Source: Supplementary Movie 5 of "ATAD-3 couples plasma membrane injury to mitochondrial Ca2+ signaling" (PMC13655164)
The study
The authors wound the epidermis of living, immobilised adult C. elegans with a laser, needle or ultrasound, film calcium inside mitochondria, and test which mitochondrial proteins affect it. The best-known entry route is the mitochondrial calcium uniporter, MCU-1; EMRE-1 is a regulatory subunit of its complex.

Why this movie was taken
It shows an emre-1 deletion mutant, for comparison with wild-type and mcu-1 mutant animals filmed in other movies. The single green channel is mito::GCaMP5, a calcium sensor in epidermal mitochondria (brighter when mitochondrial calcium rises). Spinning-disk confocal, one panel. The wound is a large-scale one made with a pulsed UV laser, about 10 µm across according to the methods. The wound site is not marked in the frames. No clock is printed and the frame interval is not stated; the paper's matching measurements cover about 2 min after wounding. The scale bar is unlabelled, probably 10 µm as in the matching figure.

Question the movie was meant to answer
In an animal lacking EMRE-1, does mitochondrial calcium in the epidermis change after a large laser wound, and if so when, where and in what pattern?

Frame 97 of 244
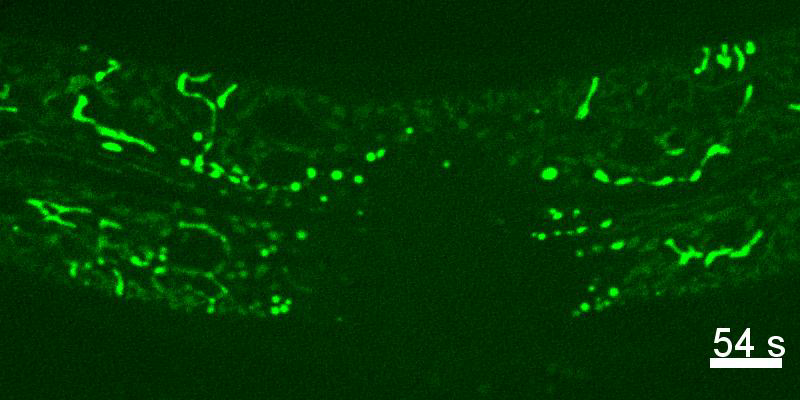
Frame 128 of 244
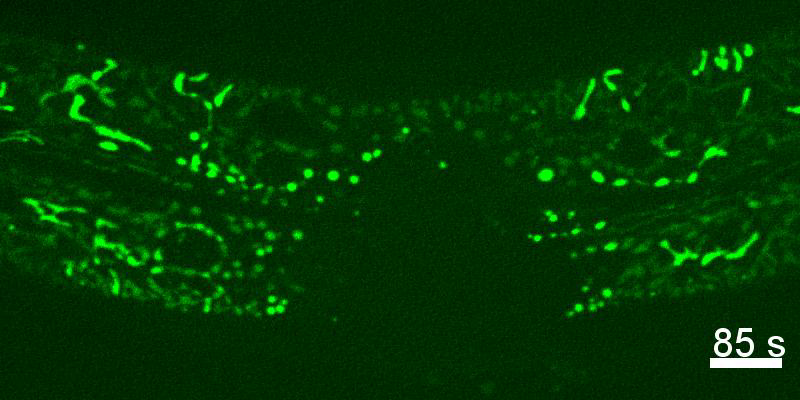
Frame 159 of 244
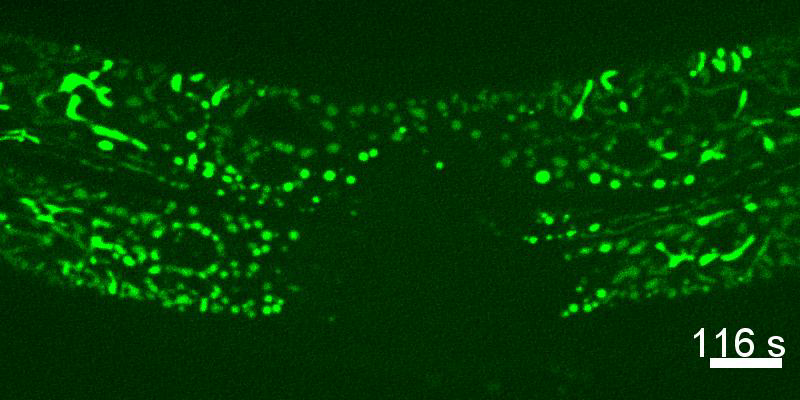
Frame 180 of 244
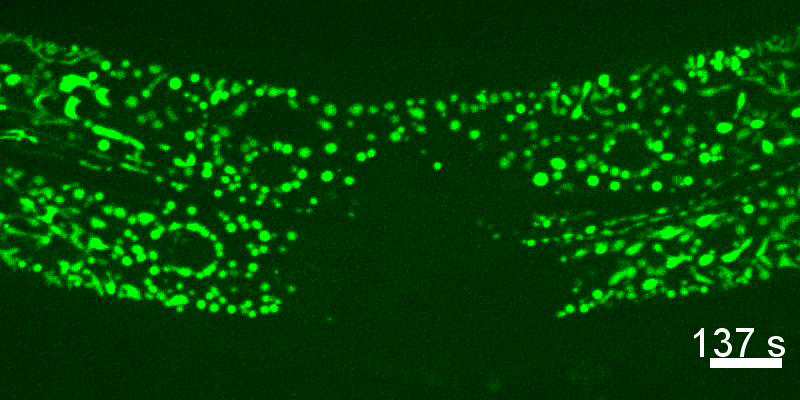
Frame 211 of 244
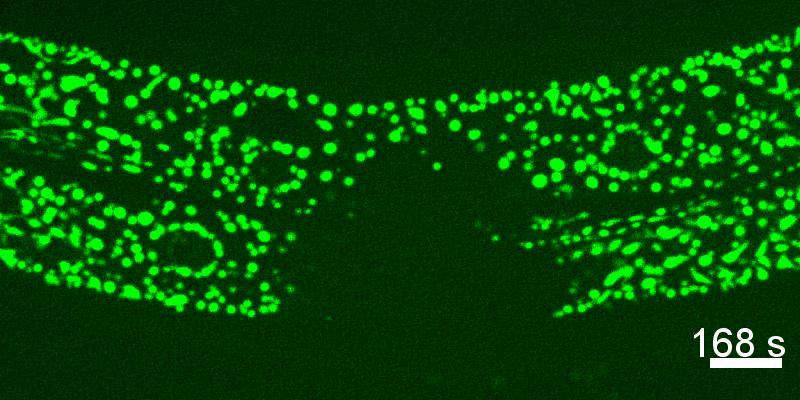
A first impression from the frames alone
The sheet-wide rise starts where a 50 + 100 frame acquisition schedule would end, so the late calcium kinetics may be much slower than the clock says. Seen: the clock runs at 0.2 s per frame from frame 3 (0.0 s) to at least frame 49 (9.2 s). Later readings (frame 56 = 13 s, frame 63 = 20 s) run at 1 s per frame, so the switch falls near frame 53 (10 s). Exactly 100 frames later is frame 153 (110 s), which is where loading and rounding both steepen at every distance from the wound. Inference: the recording was probably made in blocks, about 50 frames at 0.2 s, 100 at 1 s, then about 90 at a longer interval that the printed clock did not follow. The apparent collective switch would then be ordinary slow loading played faster, and the route without EMRE-1 could work over many minutes. If the clock is right, a synchronous, distance-independent transition after a long lag would be a real and unexplained event.

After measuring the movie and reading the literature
Printed clock looks wrong in three wound movies
The apparent sudden jump in mitochondrial calcium at a printed "110 seconds" is mostly explained by the camera slowing from about five frames to one frame per second at a true time near 30 seconds, so the response is probably faster than the movie's clock says.

No raw timestamps are available, so the schedule below is inferred. The kink itself is real, but most of it appears to be the camera. In this one emre-1 animal few mitochondria load at first; then bright area climbs about seventeenfold faster per frame after frame 154. The printed clock switches from 0.2 s to 1 s per frame at frame 53.

Biology alone should not alter everything at once in different animals. A blind scan for brightness steps puts the largest at frame 154 or 155 in three of three large-wound movies, including an immediate responder whose signal is otherwise falling; none steps at 54. Body drift also speeds up at 154 in all three and not at 54, though by unequal factors. The small-wound movie is the control: its clock makes the same 53/54 switch, and its largest brightness step falls exactly there, although its nearly motionless body shows no drift change. GFP recovering from a dark state under sparser light is a plausible, untested cause.

The simplest schedule is 150 frames at 0.2 s, then 90 at 1 s: the two minutes the paper describes. The control's 50 plus 110 frames also total 120 s, so its clock layout may have been reused. The MOESM6 wave moves at about 7 um/s at 0.2 s per frame, close to the published wild-type speed. By eye the same animal appears in Supplementary Figure 1c, where the "120 s" panel resembles frame 243, stamped 200 s, more than frame 163, stamped 120 s.

So the first reader found the right break but probably the wrong direction: frame 153 is near 30 s, not 110 s, and the plateau comes within two minutes, in keeping with the paper's delayed rise between 30 and 120 s. In MOESM5 correction makes loading nearly continuous (0.66 against 0.58 % per second).

Several measurements do not help this reading. In emre-1 a 1.3 to 3.4-fold acceleration remains, depending on the measure; it may be real, or brightening and thresholding. A blind scan of image change misses frame 153 in this animal, and rounding does not step there.

MOESM5 and MOESM6 also appear swapped relative to their captions. Main Figure 1 was not supplied and Movie 2 was not opened. The corrected kinetics are ordinary for this paper; the practical point is not to take rates or lags from the clocks printed on these three movies.

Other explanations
First reader's 50 x 0.2 s + 100 x 1 s + 90 at a longer interval, so slower kinetics (about 5%). For: the break is at the predicted frame. Against: it needs a fivefold pace change at 53/54, which is absent in 3 of 3 large-wound movies although the control shows a brightness step there; the 120 s figure panel resembles frame 243, which under this schedule would be well after 200 s.

Laser power or gain step alone (about 3%). For: would give the 4-10% jump. Against: does not explain faster drift or the lasting change in loading rate.

Printed clock right, real synchronous switch at 110 s (about 2%). Against: needs the same frame in 3 of 3 animals, one already fully loaded, with drift and brightness changing too.

Display or codec effect: the background strip shows no comparable step; unlikely.

Cadence change plus a true, modest emre-1 acceleration near 30 s: a version of the best explanation, not excluded (see novel case).

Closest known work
Nearest: PMC13655164 (opened), the same experiment, reporting delayed uptake within 2 min; what is left as new is only that three movie clocks disagree with the apparent frame cadence. PMC4169462 (opened, passages): GFP photoswitching depends on imaging rate; same photophysics as the brightness step, no calcium work. PMC7696937 (opened, passages): MCU-independent mitochondrial calcium uptake in C. elegans pharynx; different tissue and stimulus. PMC6506686 (search abstract only): Drosophila EMRE loss abolishes fast uptake. PMC13686540 (search abstract only): missing timestamps hindered reproduction of another imaging study. No published note of this clock error found in four searches.

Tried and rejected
Periodicity of frame differences as an internal clock: no stable peak. Median pixel intensity: does not show the emre-1 rise (-0.024 per frame before, 0.018±0.027 after). Blind lag-1 scan: finds the break in MOESM5 (152) and MOESM6 (153), not in emre-1. Rounding as an independent clock: no step at 153. Drift at 54 in the control: no rise. dF/F0 in emre-1 at the frames for 5/30/120 s: 1.29/1.33/2.32 by the printed clock, 1.29/1.64/4.55 by 150+90; published means roughly 2.9/3.5/6.3 read off the plot; clipped, n=1, does not decide.

